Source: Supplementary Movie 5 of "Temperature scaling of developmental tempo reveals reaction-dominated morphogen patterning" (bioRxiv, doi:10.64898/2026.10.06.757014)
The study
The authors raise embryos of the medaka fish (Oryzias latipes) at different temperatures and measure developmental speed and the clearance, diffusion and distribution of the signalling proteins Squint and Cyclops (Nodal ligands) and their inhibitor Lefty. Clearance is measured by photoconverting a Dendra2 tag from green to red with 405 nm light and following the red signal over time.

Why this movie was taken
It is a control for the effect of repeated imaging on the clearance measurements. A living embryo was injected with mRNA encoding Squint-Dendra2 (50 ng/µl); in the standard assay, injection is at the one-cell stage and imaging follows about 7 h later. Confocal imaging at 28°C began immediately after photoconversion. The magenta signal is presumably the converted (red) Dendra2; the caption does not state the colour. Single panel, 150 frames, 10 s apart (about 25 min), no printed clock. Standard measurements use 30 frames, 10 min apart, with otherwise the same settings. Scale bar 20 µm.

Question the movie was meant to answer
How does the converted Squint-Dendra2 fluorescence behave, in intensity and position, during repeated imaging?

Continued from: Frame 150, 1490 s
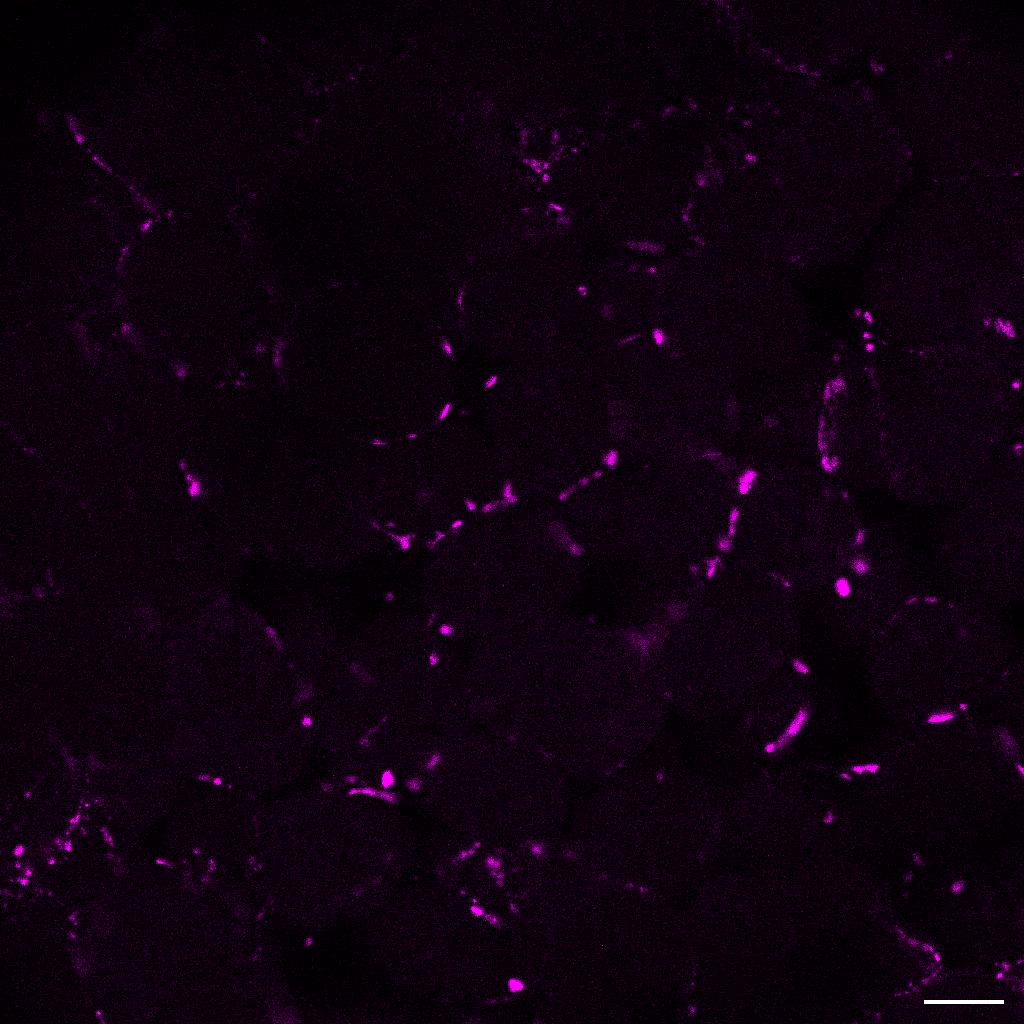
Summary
Blastomeres translate injected mRNA into Squint-Dendra2, and photoconversion marks the pool present at the flash. In other work, Squint is secreted, binds Nodal receptors and is later internalised and degraded. Here, converted Squint begins as dots and streaks along cell borders and junctions, with only haze over cell interiors, darker gaps between cells and a few dots inside those gaps (0 s). It keeps this punctate distribution while the blastomeres rearrange and carry deposits with them (550 s). A space opens left of centre by 890 s without visible diffuse ligand. The cells then divide out of step: one in the lower centre by 990 s, one right of the central gap at about 1260–1360 s, one at the upper right by 1390 s, and one at the upper left whose furrow is nearly closed at 1490 s. Ligand rides on the furrows and lines new contacts as beads. Other deposits fade and recover locally, probably because tilting or sliding membranes cross the optical section. Most bright ligand is therefore probably held at surfaces, in clefts or in nearby vesicles. Binding, internalisation and signalling are not directly visible.

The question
Partly answered. Over 150 exposures, five times the standard number, converted Squint shows no net loss. Mean signal falls about 6% by 490 s, returns to its starting level by 890 s and ends about 2% above it. The bright deposits together gain about 50%, nearly all after 700 s, while the haze over cells ends about 3% lower. Few points are saturated. Ligand stays at borders and junctions, moving with cells. Severe bleaching is unlikely. The late gain means this field cannot measure modest bleaching or clearance: cleaving, shifting cells bring ligand-rich membranes into the section, and blue imaging light, if used, could convert more Dendra2 (PMC2838829). Whole-volume intensity measurements, with fixed-sample and non-488 nm controls, would settle this.

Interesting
1. Dividing cells carry Squint into their new contacts. Deposits lie at both ends of the lower-central furrow (930–990 s), a band becomes a beaded daughter interface (1290–1400 s), and dots lead the upper-left furrow (1450 s). Division could thus hand surface ligand to both daughters and build local stores between them. Confidence: high for division and ligand on the furrow, low for function. Test: membrane and nuclear labels in z-stacks, with blocked cytokinesis or exocytosis.

2. Dots sit inside the gaps (0, 550, 1110 s); the right-hand dot moved less than 1 µm in 100 s. Squint may be tethered to matrix or thin protrusions, possibly slowing its spread. In zebrafish, Nodal molecules diffuse quickly in such cavities and are held more at cell interfaces (PMC9569377), so fast, dilute ligand would be missed here. Confidence: moderate. Test: particle tracking with membrane and matrix labels, then heparan sulphate removal.

3. Squint outlines a hollow structure beside the right-hand gap, elongated to over 20 µm by 1490 s. That length makes a simple vesicle less likely than a protrusion or narrow cleft, perhaps a local site of ligand retention. Confidence: moderate for the rim, low for its identity; overexpression could also cause aggregation. Test: z-stacks with membrane and endosome markers, lower mRNA doses or endogenous tagging.

